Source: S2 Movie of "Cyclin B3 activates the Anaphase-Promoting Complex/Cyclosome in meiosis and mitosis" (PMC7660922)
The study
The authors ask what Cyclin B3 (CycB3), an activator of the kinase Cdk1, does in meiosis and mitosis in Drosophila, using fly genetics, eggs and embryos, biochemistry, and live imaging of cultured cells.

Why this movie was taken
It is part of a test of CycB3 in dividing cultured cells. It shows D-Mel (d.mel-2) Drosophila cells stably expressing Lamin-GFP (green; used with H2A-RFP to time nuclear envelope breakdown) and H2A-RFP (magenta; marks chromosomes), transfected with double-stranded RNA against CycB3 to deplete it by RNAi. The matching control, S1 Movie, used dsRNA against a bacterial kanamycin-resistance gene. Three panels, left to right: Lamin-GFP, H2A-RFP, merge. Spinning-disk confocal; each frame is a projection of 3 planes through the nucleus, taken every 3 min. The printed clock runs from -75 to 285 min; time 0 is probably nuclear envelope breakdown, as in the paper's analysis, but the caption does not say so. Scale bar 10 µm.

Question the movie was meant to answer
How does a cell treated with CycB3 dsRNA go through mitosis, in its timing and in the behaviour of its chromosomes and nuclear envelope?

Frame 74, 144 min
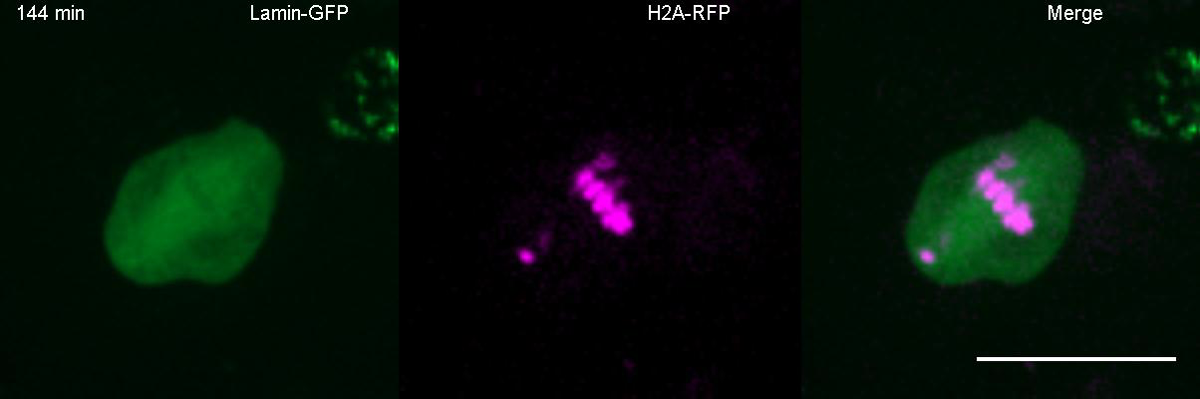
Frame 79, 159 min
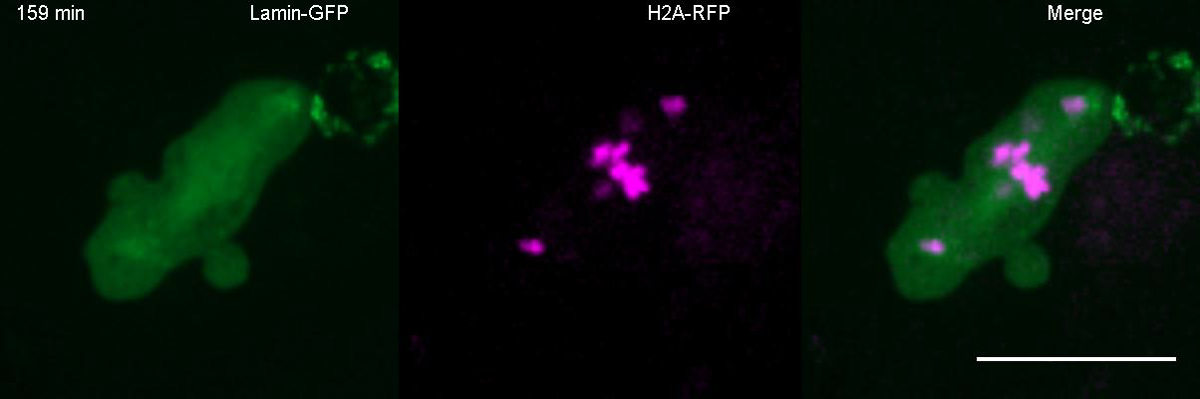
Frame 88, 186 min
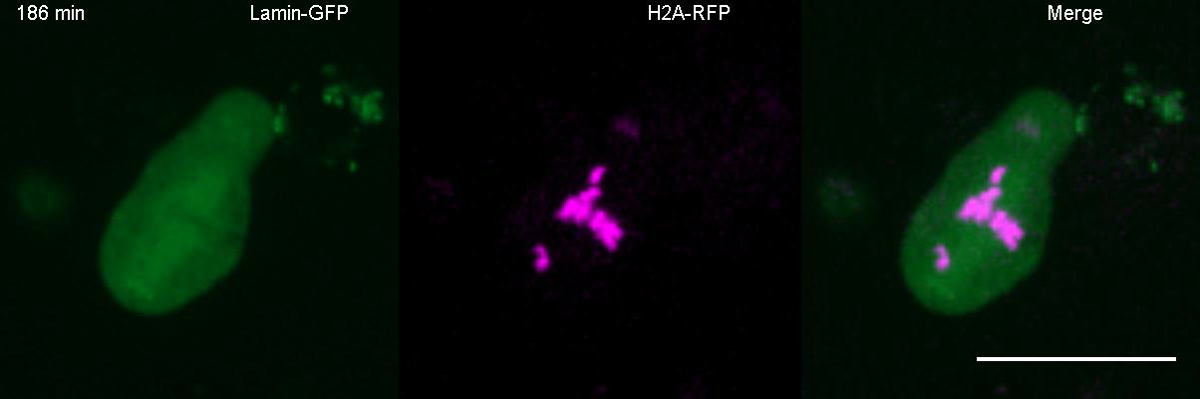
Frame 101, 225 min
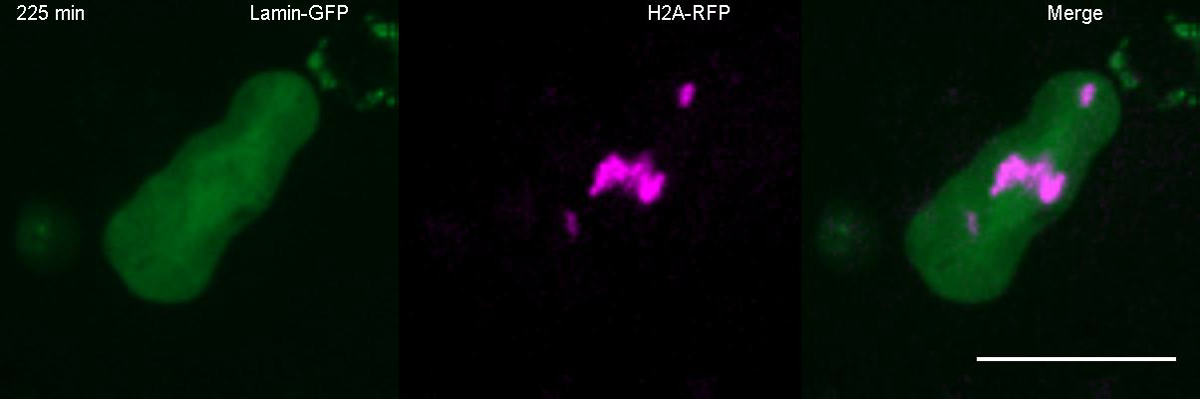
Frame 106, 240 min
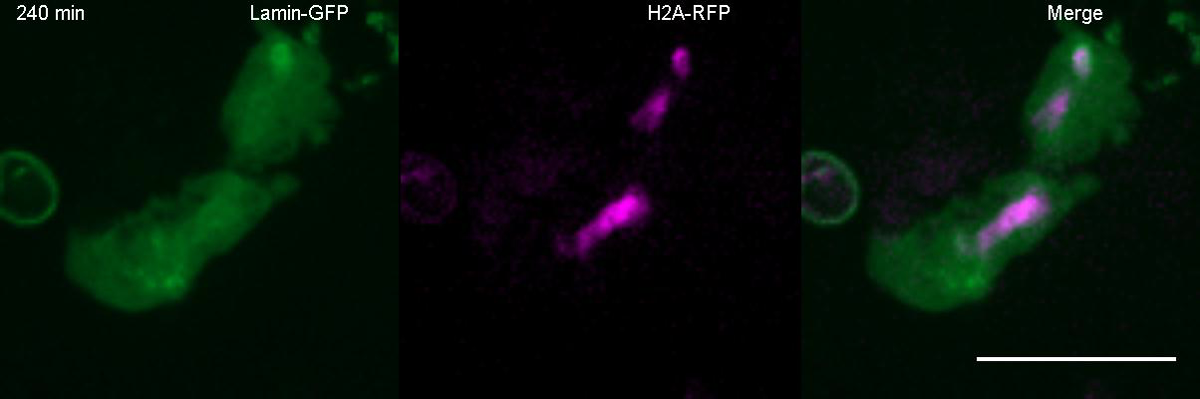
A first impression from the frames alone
Lamin gathers only on pole-side chromosomes while central ones stay bare. Seen: at 162-171 min lamin brightens beside or around both distant bodies, but no comparable rim forms on the central cluster of the same uncleaved cell. Cell-wide Cdk1 activity alone would not predict such a spatial split. Known: in Drosophila cells midzone Aurora B delays envelope assembly on chromatin that has not moved far from the centre (PMC6706241). Inference: a position-dependent signal may already operate before any ordered anaphase. Membrane concentrated at the poles, or the small size of the bodies, could also explain it.

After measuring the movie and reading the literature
Envelope protein briefly gathers by end-lying chromosomes
In one dividing fly cell depleted of Cyclin B3, the nuclear envelope protein lamin gathered for about 15 minutes on or beside stray chromosomes near both ends of the cell but not on the central mass, then dispersed as the cell shortened; whether the chromosomes or the cell ends attract it is untested.

Whether chromosomes or poles attract the lamin could not be decided: this needs Aurora B inhibition and membrane, tubulin or kinase markers, and the one proxy test I could run came out mixed.

When a cell leaves mitosis, lamin returns to its chromosomes. In the control cell this comes only after both sets have moved apart: 1.14 times cell median at 54 min, about 2.6-2.7 at 63 min. The CycB3-depleted cell never makes an ordered anaphase, yet it elongates, shortens, elongates again and furrows.

The first reader's observation holds, in one cell. At 162-171 min lamin brightens on or beside 2 of 2 polar bodies in a shared cytoplasm, reaching 1.78 and 1.79 times the local level. Only the upper body gets a near-complete rim, 6 of 8 sectors, and only at 171 min; before that its lamin is poleward foci. At the lower body the brightest focus lies beside the DNA. The central cluster stays a dark slit, although diffuse spindle lamin keeps its ratio high. Bodies of similar size part-way out stay at 1.15-1.28, so size is not the reason.

The event reverses. By 180-186 min lamin at both bodies is near background with the DNA in focus at 180-183, and the cell shortens from 14.9 to 11.1 µm by 201 min. The apparent upper drop at 174 min is partly loss of focus. Distance alone is not enough: a body 5.0-5.3 µm out had little lamin at 144-147 min. Some change in the whole cell must open the window. At the second elongation the upper body gains lamin from 225 min and the cluster follows at 249-264, by then across a furrow.

A midzone gradient of Aurora B and Cdk1, documented in S2 cells together with reversal (PMC6706241), could explain who responds. So could lamin or membrane gathering at poles. Against same-level DNA-free cytoplasm, polar bodies are raised in mean but scarcely in peak. In S5, the one other no-anaphase cell, lamin gathers beside one centrosome, 1.20 to 2.43 times median, while CycB-marked material stays central; without a DNA marker this cannot exclude a chromosome there. I put pole pooling at about 50% and the gradient at about 35%.

The paper does not report the episode; Fig 2A shows this cell but skips from 84 to 234 min. Envelope delay by position and mitotic reversal are both known. What remains new is a brief, reversible lamin gathering near polar chromosomes without anaphase, seen in one cell.

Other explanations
1. Pole-pooled membrane or lamin, chromosomes partly incidental: about 50% as the main spatial cause. For: poleward foci precede the upper ring (159-168), DNA-free foci at the lower pole as bright as or brighter than the body, lower-pole foci remaining at 177 min, foci 1.4-2.7 µm from DNA at 234 min; in S5 lamin beside one centrosome rises from 1.20 to 2.43 times cell median (156-220 min) while kinetochore-like CycB stays central. Against: ring on the upper body at 171; S5 cannot exclude an unlabelled chromosome there, and its other pole reached only 1.34 at 220.
2. Small body size: about 4%. Against: bare bodies of similar area at 1.7-2.3 µm.
3. Dense spindle microtubules block envelope on central chromosomes (model): about 8%; no tubulin marker, so untested.
4. Focus, projection or neighbour bleed for the whole event: about 3%. The neighbour touches the upper tip at about 159 min and the upper body leaves focus at 174, but both poles brighten together and the event recurs.

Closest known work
Nearest, opened: PMC6706241. S2 and human cells; a midzone Aurora B / CycB1-Cdk1 gradient delays envelope reformation, and cells with blocked cyclin degradation in anaphase revert to metaphase-like. Same: position-linked delay and reversal. Left as new: lamin coming and going near polar chromosomes with no ordered anaphase, after CycB3 RNAi (1 cell).
PMC7289584 (opened): review of Afonso 2014 (lagging chromosomes assemble lamin B late in S2 cells), DNA-tether and spindle-barrier models. There a lagging minority is late; here the central majority is.
PMC11379398 (opened; one introduction passage returned): its abstract reports PP2A/Ankle2-dependent BAF and lamin recruitment; no pole passage was found.
Not opened, search results only: PMC3149067 (chromosome scattering after long metaphase), PMC5569077 (trailing chromatids delay envelope reassembly), PMC5004606 (lamin stays on the spindle envelope in fly male meiosis).

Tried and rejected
Against my reading: (1) peak lamin at the polar bodies is not clearly above DNA-free cytoplasm at the same axial position (0.88-1.28 at 162-171); near the upper tip that comparison may include the bright neighbour. (2) Lower DNA-free foci are as bright as or brighter than the body. (3) The rim is one body in one frame. (4) Cluster ratios are as high as polar ones because of spindle-region lamin. (5) My earlier use of the 174 min upper drop as loss at constant distance is withdrawn: the body was out of focus. (6) In S1 lamin is still low (1.14) at 54 min on chromosomes already near the poles, so position alone is not enough there either.
Rejected: body size; distance alone; saturation. Normalising to the whole-cell median was replaced by local rings. Positive control: lamin on S1 chromosomes rose 1.14, 1.9, about 2.6-2.7 at 54, 60, 63 min. A check was truncated and rerun as 25; a check failed part-way and was rerun as 40. In S5 the automatic lamin peak often fell in a neighbour, so only CycB-bright pole regions were used.

